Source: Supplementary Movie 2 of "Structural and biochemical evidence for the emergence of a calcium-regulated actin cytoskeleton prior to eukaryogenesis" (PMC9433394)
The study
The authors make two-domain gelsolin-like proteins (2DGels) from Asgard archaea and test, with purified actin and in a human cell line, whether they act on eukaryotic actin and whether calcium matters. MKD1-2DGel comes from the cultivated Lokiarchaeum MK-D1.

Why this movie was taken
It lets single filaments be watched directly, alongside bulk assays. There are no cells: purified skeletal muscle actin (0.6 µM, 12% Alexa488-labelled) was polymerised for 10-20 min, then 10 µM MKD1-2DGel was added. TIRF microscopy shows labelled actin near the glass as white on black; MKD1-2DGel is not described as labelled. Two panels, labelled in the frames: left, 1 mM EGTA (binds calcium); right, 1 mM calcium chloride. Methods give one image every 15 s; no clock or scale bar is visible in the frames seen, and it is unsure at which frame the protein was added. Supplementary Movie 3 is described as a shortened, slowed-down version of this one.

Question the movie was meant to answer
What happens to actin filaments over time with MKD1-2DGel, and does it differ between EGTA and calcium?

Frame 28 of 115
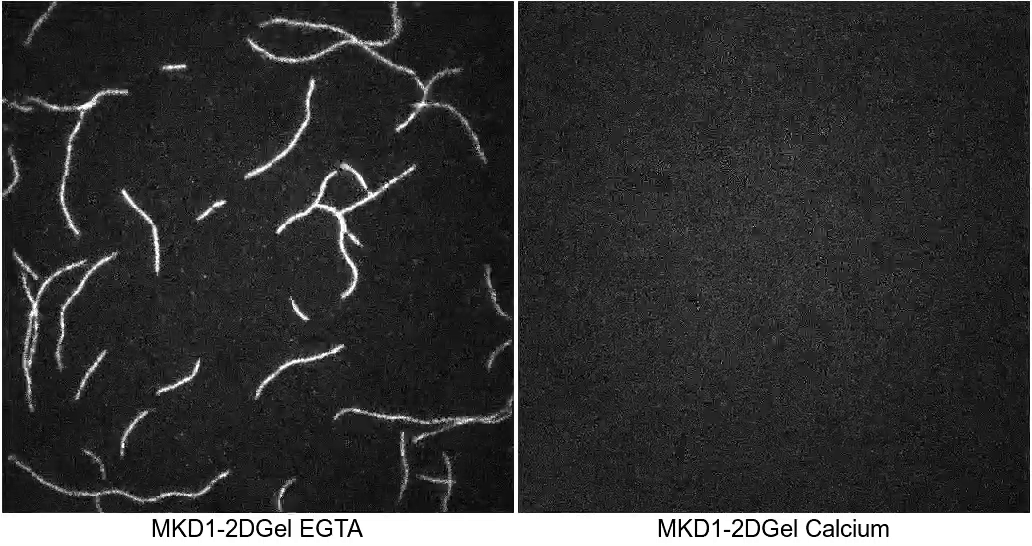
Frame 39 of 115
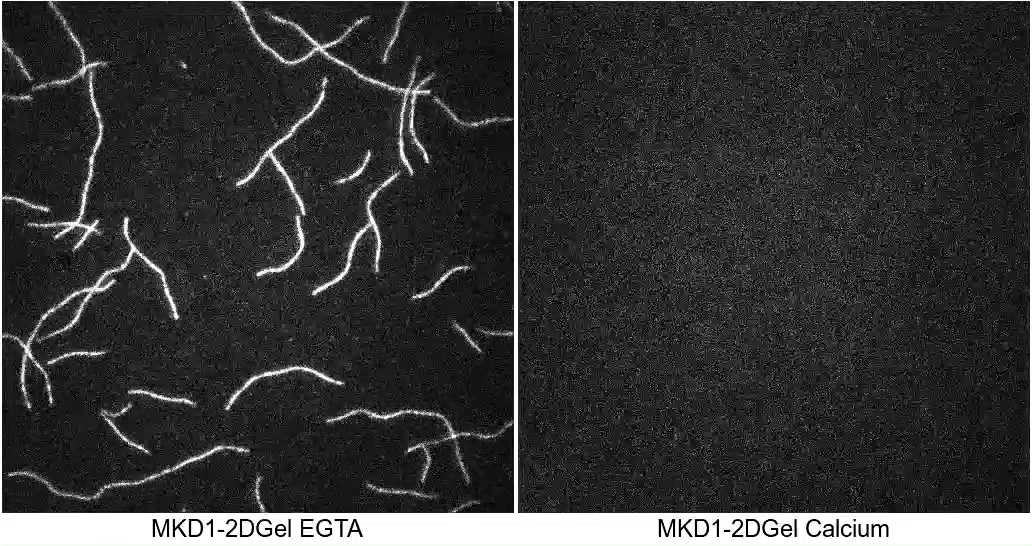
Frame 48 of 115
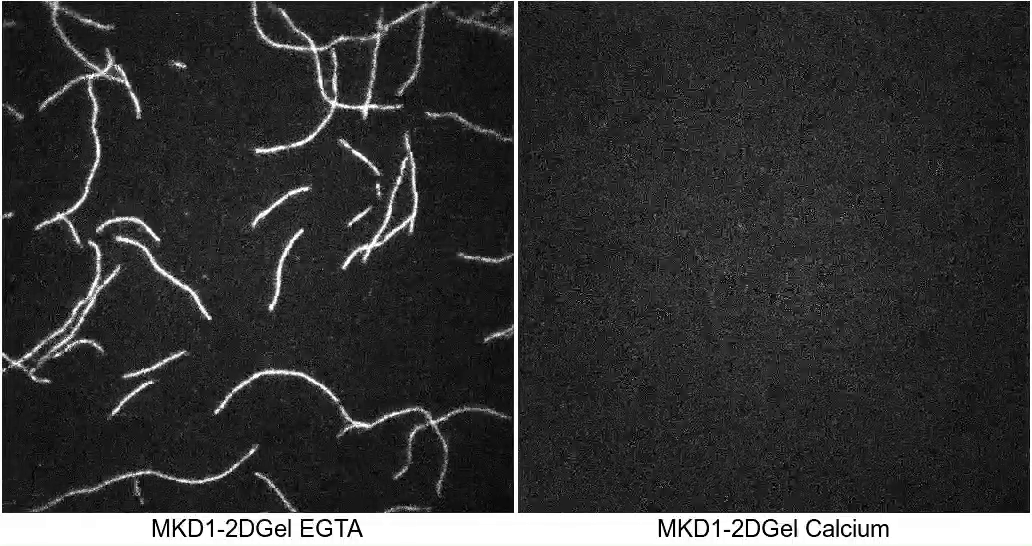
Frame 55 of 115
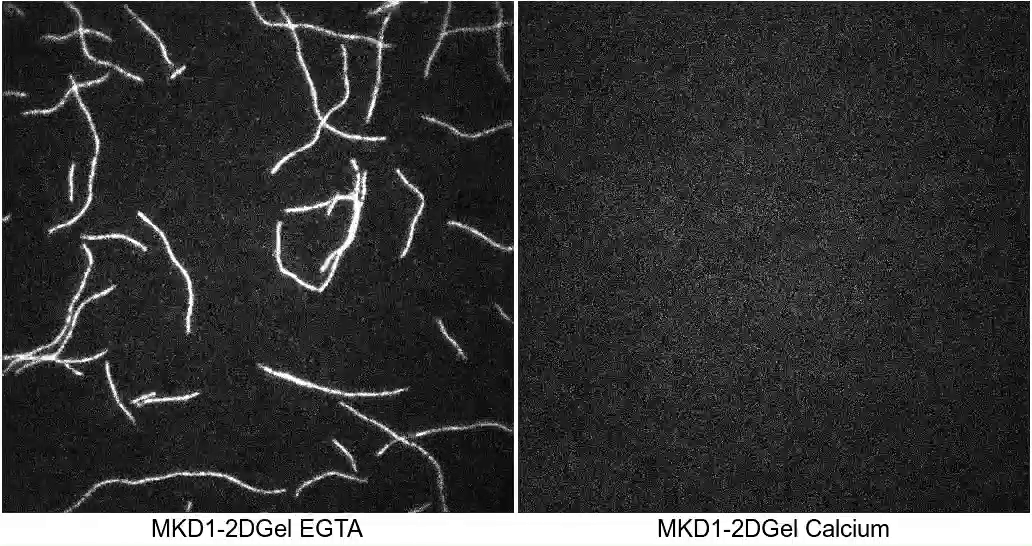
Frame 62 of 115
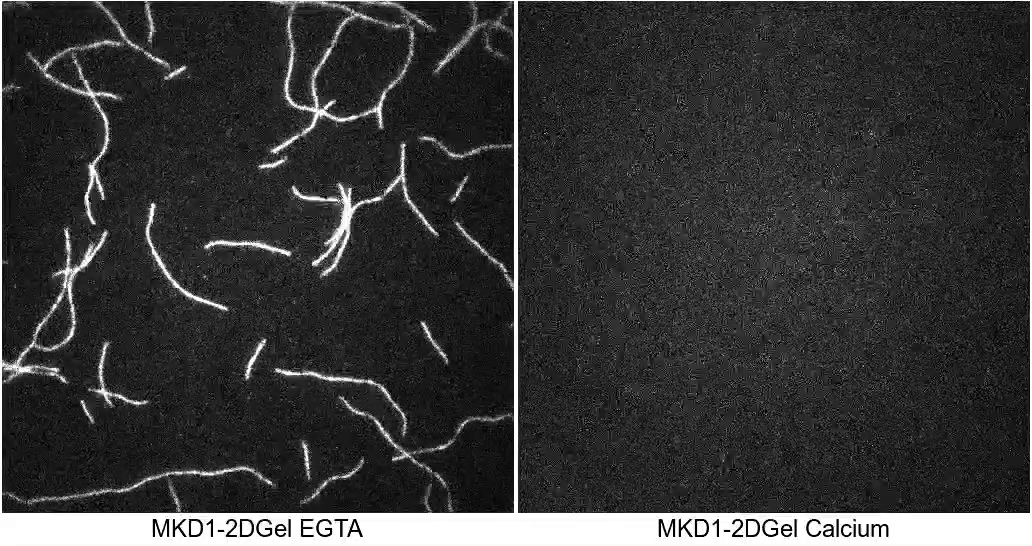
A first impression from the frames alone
Growing and non-growing actin filaments coexist in EGTA. Frames: the isolated filament roughly doubles in length at a steady pace, and the arched one also grows, while the central filament stays at one length for many minutes in the same field. Known: sequestered or depleted actin would slow every barbed end alike. Inference: some barbed ends are blocked, perhaps by MKD1-2DGel capping without calcium even though it does not sever. Damaged ends, surface sticking or contaminating capper in the actin are alternatives.

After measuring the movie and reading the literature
Growing and stalled actin filaments share one field
In one movie without calcium, 2 well-followed actin filaments lengthened steadily while 6 others in the same view stayed the same length or nearly so for 4 to 11 minutes; 2 stalled filaments also appear beside growing ones with a different protein, and without an actin-only movie the cause is unknown.

The test that would decide the cause, an actin-only movie in EGTA, does not exist for this paper. What follows confirms a pattern and leaves its cause open.

An actin filament lengthens mainly at its barbed end. If free actin ran short, or an added protein soaked it up, all barbed ends should slow together. The first reader saw filaments lengthening beside one that did not, and suggested that MKD1-2DGel might cap some ends without calcium.

The pattern is there. The file holds 81 distinct images over 20 minutes. Of 23 traced filaments long enough to judge, 2 grew steadily at 7 pixels/min, 3 grew less certainly, 6 were flat or nearly so for 4-11 minutes, 3 shortened through breaks or tracking jumps that I could not separate, and 9 were inconclusive. In one window the isolated filament gained 7.2 pixels/min while the central one lost 0.7. In the growers the label pattern stays still while one end advances. That pattern also confirms identity for three flat filaments; for the named central one it is weak and overlays carry the case. Monomer shortage is excluded; a blocked or inactive barbed end is inferred.

The agent of the block is untested. In the paper's Loki2DGel EGTA movie, 3 of 7 remeasured filaments grew and 2 stayed flat for 9.5 minutes, with identity confirmed. Flat tracks in its calcium panel failed that check and are dropped. The isolated MKD1 filament kept its pace in 10 micromolar protein, and bulk assembly in EGTA is near normal in the main curve and two repeats. Trace capping protein, light damage or end contact with the glass are therefore likelier, but not separated.

Some results point the other way. Loki2DGel can itself act like a capper in calcium, so it is not a neutral control, and its EGTA rates are spread. The arched filament may slow (8.6 to 5.0, overlapping intervals), and total traced length rises more slowly late, as gradual capping would give, though crowding would too. Bulk assays could miss a minority of capped ends.

The paper reports severing in calcium and not EGTA, shows EGTA snapshots (Fig. 5f), and plots single-filament rates only for Heim2DGel, where three EGTA filaments are slow (Fig. 5i). The capping models and repeat assays do not address stalls. Pauses in such assays are documented (PMC4375888). Flightless-I caps without calcium but strongly suppresses growth (PMC7509490). What is left as new is only this instance. I score it as real but probably an ordinary feature of the assay.

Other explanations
1. MKD1-2DGel capping in EGTA, about 12%. For: protein in excess, possible slowing of track 14, late slowing of total length. Against: track 7 steady for 13.5 min, normal pyrene assembly, 2 flat filaments with Loki2DGel. EGTA depolymerisation with 0.25 uM MKD1 is inconsistent: slightly high at the end in Supp. Fig. 4c, close to actin or faster in Supp. Fig. 11.
2. EGTA-resistant caps from brief calcium carry-over at protein addition, about 8%. For: would give a fixed two-population pattern; gelsolin caps outliving calcium removal is background knowledge, not tested. Against: no severing seen in EGTA by the authors; flat filaments with Loki2DGel.
3. Whole-filament sticking, about 5%. Against: flat filaments move across the field. Local end contact belongs to the preferred group.
4. Identity error, about 5% for the overall coexistence. For: pattern test weak for tracks 20 and 36 and failing for 25. Against: 26, 38, 23 pass.
5. Global depletion or sequestration, under 2%. Against: neighbours grow at 7 px/min.
Remainder: unknown.

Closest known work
Nearest: PMC4375888 (opened; eLife 2015). Barbed ends grow at constant velocity with occasional pauses; earlier TIRF reports of pauses were attributed to artefacts; surface effects and photo-dimerisation discussed. Same: non-growing spells beside steady growth in pure-actin TIRF. Differs: tethered filaments, other proteins, focus on the pointed end. Left as new: only that such stalls, 4-11 min long, occur in this movie with MKD1-2DGel, cause unknown.
PMC7509490 (opened): Flightless-I, a gelsolin relative, caps without calcium and does not sever; its GH13 construct at 10 nM cuts growth to 0.28 subunits/s. Differs: bulk assembly is inhibited in EGTA, unlike MKD1-2DGel.
PMC9433394 (source, opened): Fig. 5i rate spread for Heim2DGel.
PMC10326068 (abstract only): capping protein arrests growth.
Kuhn and Pollard 2005, Fujiwara 2007, Niedermayer 2012: seen only as citations in PMC4375888.

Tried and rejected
Heim panels: short tracks, noise about 3 px on 20-30 px filaments. Loki calcium flat tracks: slopes -1.05, 0.02, -1.36, -1.05, but label patterns at 3 min or more do not beat or barely beat the reversed control (0.26 vs 0.39, 0.77 vs 0.71, 0.36 vs 0.37, 0.26 vs 0.58), so my earlier use of them is withdrawn. Stalled fraction: selection favours short isolated filaments. Small rod near the top, constant by eye over f18-62: its automatic track jumps objects. Total length as a capping test: confounded by crowding. Pattern test for Loki grower 28 returned no usable long-gap value (too short); its adjacent value is 0.74 vs 0.41. A check returned nothing and was rerun as checks. Searches for original pause and photo-dimerisation papers did not find them.

